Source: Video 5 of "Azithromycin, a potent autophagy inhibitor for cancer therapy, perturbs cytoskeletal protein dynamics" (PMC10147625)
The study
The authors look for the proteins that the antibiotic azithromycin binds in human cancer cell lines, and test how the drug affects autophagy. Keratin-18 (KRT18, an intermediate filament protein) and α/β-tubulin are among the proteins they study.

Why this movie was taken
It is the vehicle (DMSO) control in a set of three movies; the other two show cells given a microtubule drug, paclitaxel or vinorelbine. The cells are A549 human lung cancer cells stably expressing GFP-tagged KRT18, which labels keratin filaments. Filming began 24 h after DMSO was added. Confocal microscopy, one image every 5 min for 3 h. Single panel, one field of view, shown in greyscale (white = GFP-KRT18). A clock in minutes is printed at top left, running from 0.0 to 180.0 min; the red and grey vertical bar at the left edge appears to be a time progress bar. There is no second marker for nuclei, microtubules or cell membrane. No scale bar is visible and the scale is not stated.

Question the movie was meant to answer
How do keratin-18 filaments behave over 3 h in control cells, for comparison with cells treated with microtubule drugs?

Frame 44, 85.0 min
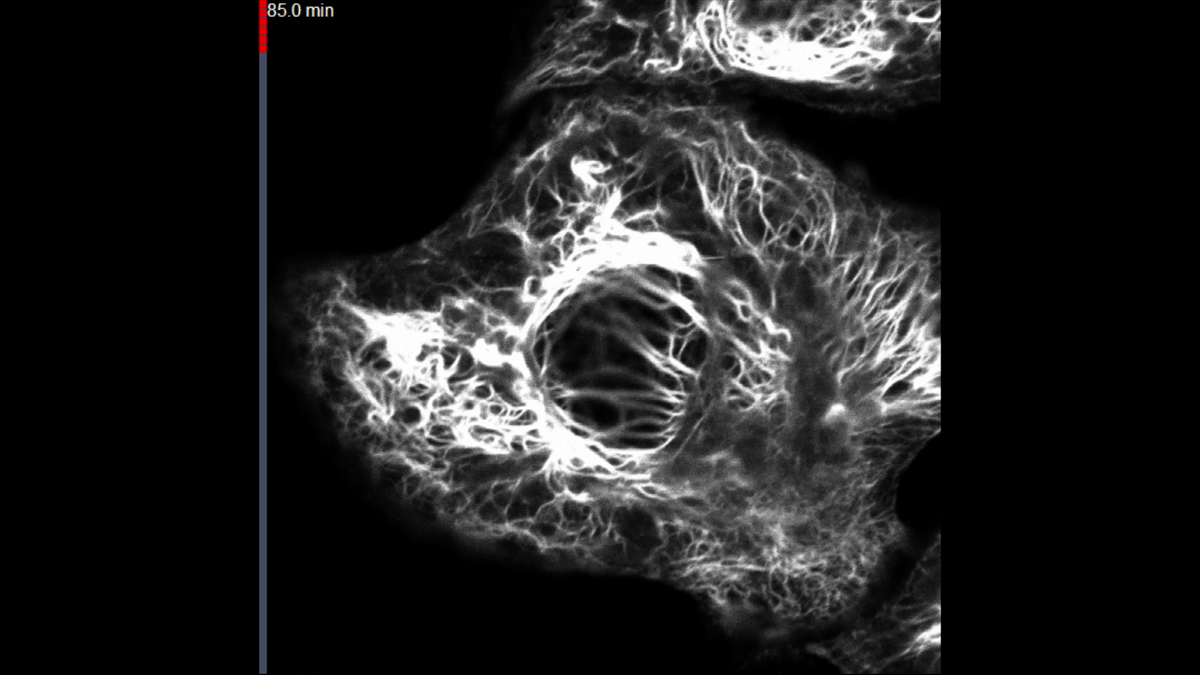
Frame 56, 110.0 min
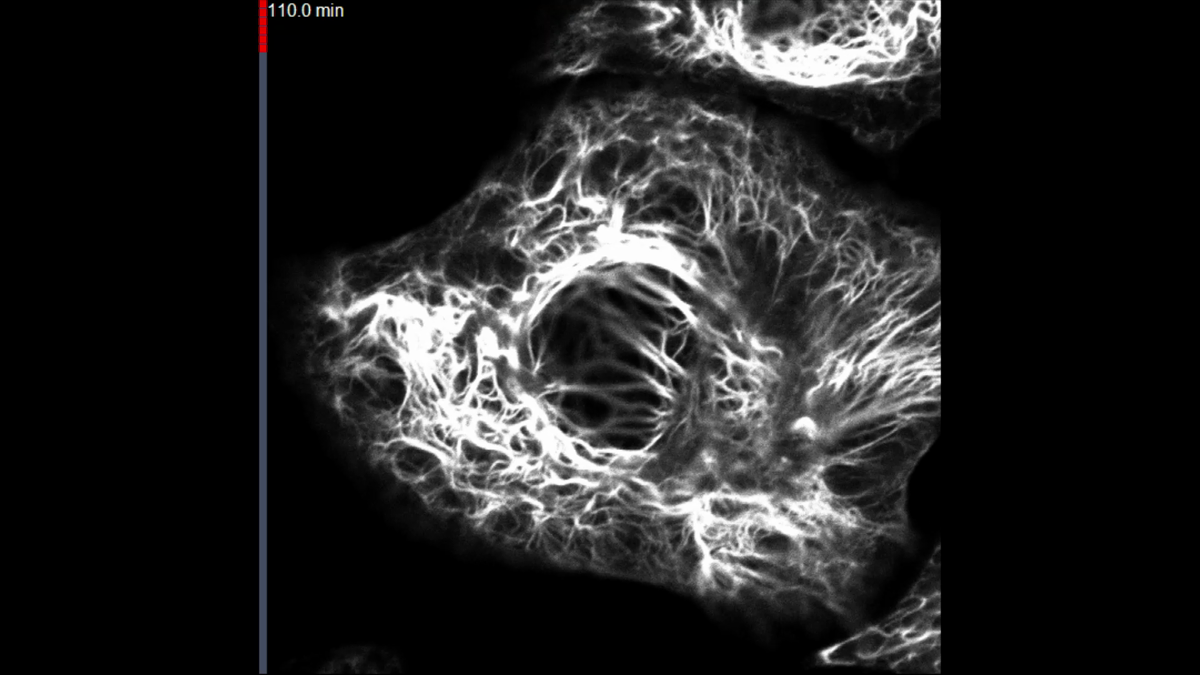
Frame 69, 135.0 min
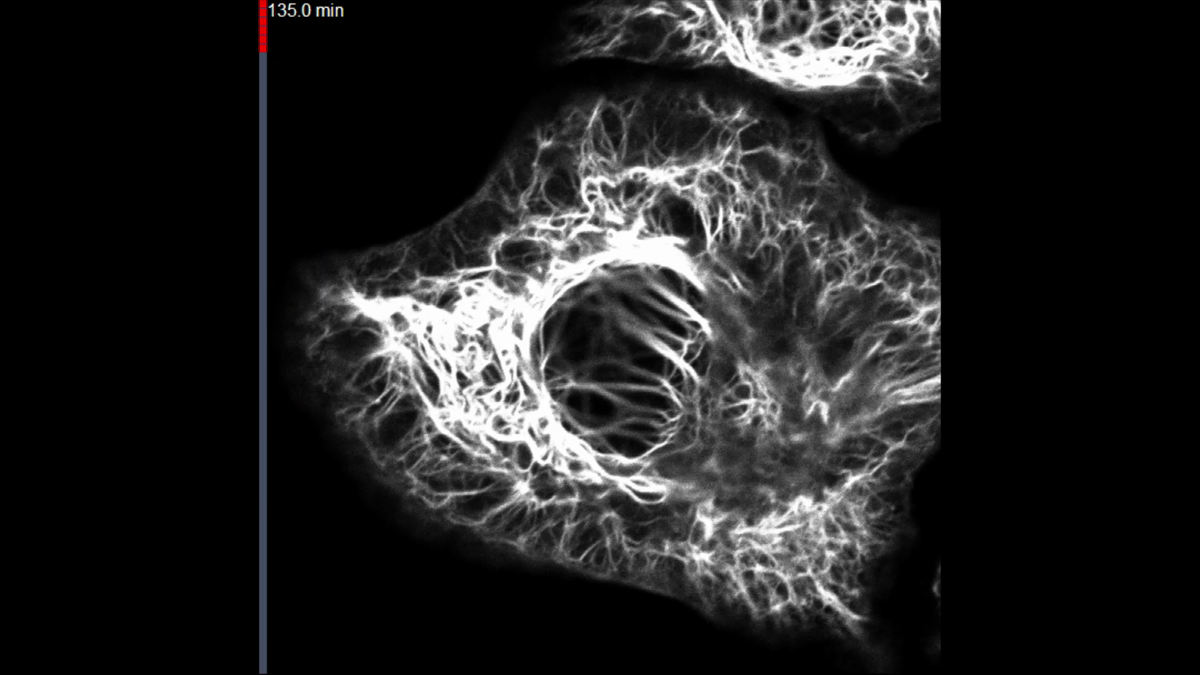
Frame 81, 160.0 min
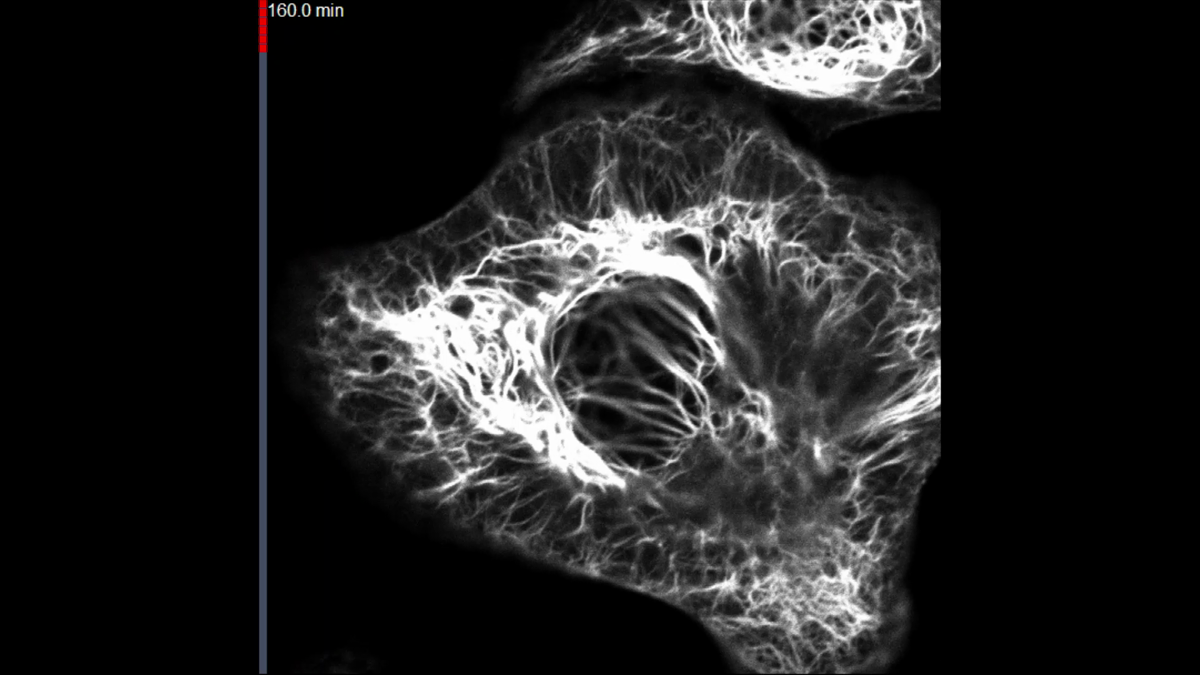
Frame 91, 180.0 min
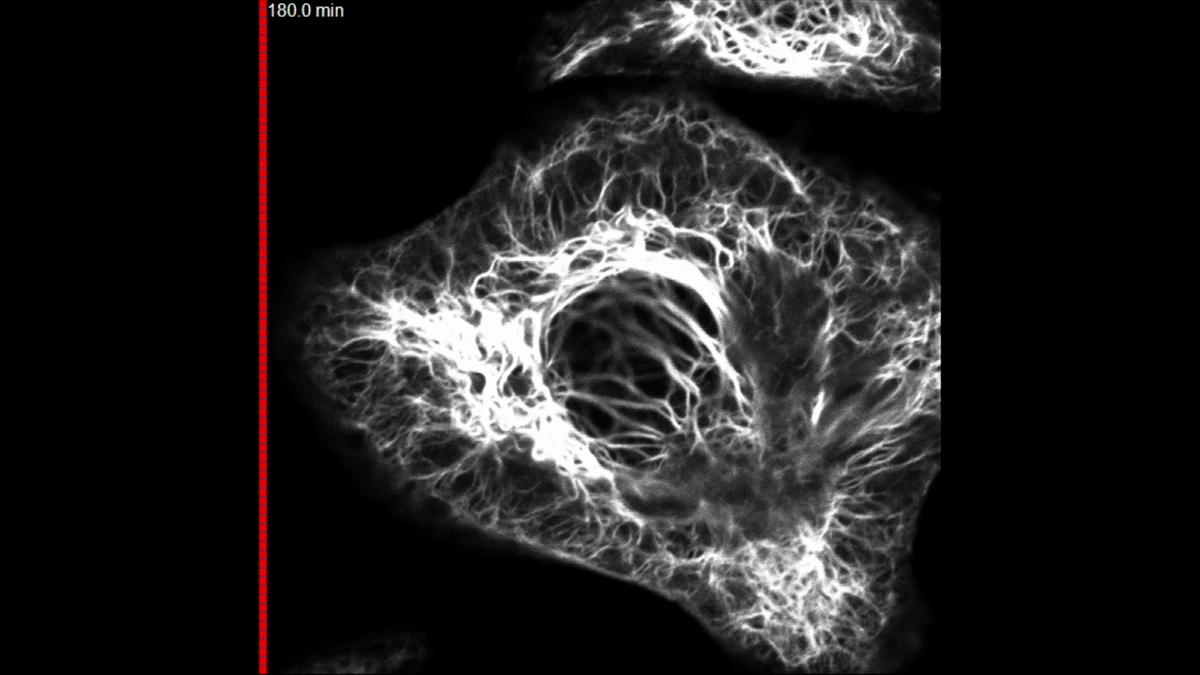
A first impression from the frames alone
A keratin-poor sector opens beside the nucleus, with fine streaks fanning outward like an aster. Seen: from about 105 min a darker wedge widens on one flank of the nucleus. By 145 to 180 min faint, nearly straight streaks cross it and fan outward, and brighter cables on its far side point toward the same juxtanuclear area. The rest of the cell keeps a curved or looped mesh. Known: keratin layout can depend on microtubules and linkers, and a juxtanuclear zone often holds the centrosome and Golgi. Inference: the sector may mark the microtubule organising centre, with keratin aligned along or cleared by microtubules. If so, it is the feature that the microtubule drugs should abolish, and a useful readout for this movie set.

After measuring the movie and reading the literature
Keratin fans out from beside the nucleus
In one untreated lung cancer cell, fine keratin filaments fan out from a spot beside the nucleus while a keratin-poor wedge opens next to it; this looks like the layout of a microtubule centre, but nothing in the movie marks that centre, so the cause is untested.

What is missing comes first: no microtubule, centrosome or Golgi marker was imaged in this cell, so the proposed cause cannot be tested here, and the one available indirect test, the drug movies, was inconclusive.

What is seen, in one untreated A549 cell, is a region beside the nucleus where the keratin network changes character. Elsewhere keratin is a curved mesh and a cage round the nucleus. On the right flank a hazy zone is present from the first image and becomes a dark wedge crossed by fine, nearly straight streaks. The reader's description holds, except that the sector is visible by 60-70 min, not first at 105.

It is not global dimming. In a box following the nucleus, brightness on this flank falls from 84-125 to 54-60 grey levels, while the opposite flank, after an early dip, rises to 163-179. Low-keratin area reaches 0.40-0.48 on the right against 0.12-0.16 on the left, with ups and downs on the way.

The filaments point to a common region. A score that weights all directions equally places one of its three strongest points there in 34 of 37 images and in 26 of 26 from 55 min, with the region chosen after the fact. After cell edges are excluded, 10 of 13 printed strongest points are at the focus, two at a neighbouring cell's border and one on the left flank. Against a fixed early centre, fits to the right sector find no nearby focus before about 45 min; later the focus drifts downward and its score weakens as the wedge darkens.

This geometry would follow if keratin copied microtubules round a juxtanuclear centre. Tension between cage and cell margin, as in keratinocytes, or regional flow, would also explain part of it. I put the first at about one half.

In other movies, one control cell in Video 1 shows a similar patch in 4 of 6 printed images, without a shown wedge. By eye the four main paclitaxel- and vinorelbine-treated cells have rings and coils and no fan, but size-matched scores nearly equal the control's. Loss of the fan under drug is therefore not demonstrated and the suggested readout is not validated.

The source passages and Figs 2, 4 and S4 do not describe the feature. The nearest opened paper shows keratin moving with asters in egg extract. What remains new is one cell's off-centre fan with an opening wedge. A live centrosome and tubulin marker in the same cell would decide.

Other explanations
1) Bulk keratin flow and tension without a microtubule centre. For: left flank gains as right loses, the lower right margin advances, radial straight keratin under tension is known in keratinocytes, and the drifting, weakening focus fits. Against: radial in 5-6 of 8 octants in most images. Untested: adhesion or actin marker. About 28%. 2) An organelle mass excludes keratin. For: a round keratin basket between nucleus and focus at about 115-155 min, a bright knob near the focus at about 80-120 min. Against: exclusion alone predicts tangential filaments. May coexist with the best explanation. About 13%. 3) Optical plane: thick juxtanuclear region out of focus. For: haze, apparently single plane, transient at 125 min. Against: sharp streaks inside the wedge and stable sharpness. About 9%.

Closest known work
Nearest opened: PMC7759381, frog egg extract: keratin moves together with microtubule asters. Same: keratin coupled to an aster. Differs: cell-free, no keratin-poor wedge. PMC7924876 (opened): in HaCaT cells latrunculin and/or nocodazole give straight radial keratin anchored at hemidesmosomes; a counter-case, since radial keratin is explained by tension and centred on the nucleus. PMC4805305 (opened): keratin is disassembled mainly around the nucleus, with a stable cage; a route to local clearing without a microtubule centre. PMC5040972 (opened): review stating that intermediate filaments affect Golgi and centrosome position. Not opened, listing only: PMC13558057, star-like keratin bundling and nuclear uncaging in stretched epithelia, possibly close in appearance; PMC7067805, inward keratin flow in migrating keratinocytes. Left as possibly new: an off-centre keratin fan with a widening keratin-poor wedge, in one live A549 cell. Searches covered open PMC titles and abstracts only.

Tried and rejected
Single-sector radial score: does not separate drug from control; parallel bundles in drug cells reach 0.6-0.89. First aster map: strongest point often a cell border; the edge-excluded version still gives border peaks in some images and one left-flank peak. Drug comparison at native scale (0.21 and 0.17 against 0.36) vanished largely when drug cells were enlarged 1.25x (0.32 and 0.30, maxima 0.37 and 0.35); not claimed. Azithromycin fields (medians 0.27-0.35) overlap control fields (0.34-0.38), and many maxima there are cell borders. Kymograph from the focus too noisy to show direction of clearing. Not run: a cell-by-cell count in Videos 1 and 2, and an orientation score limited to wedge pixels.

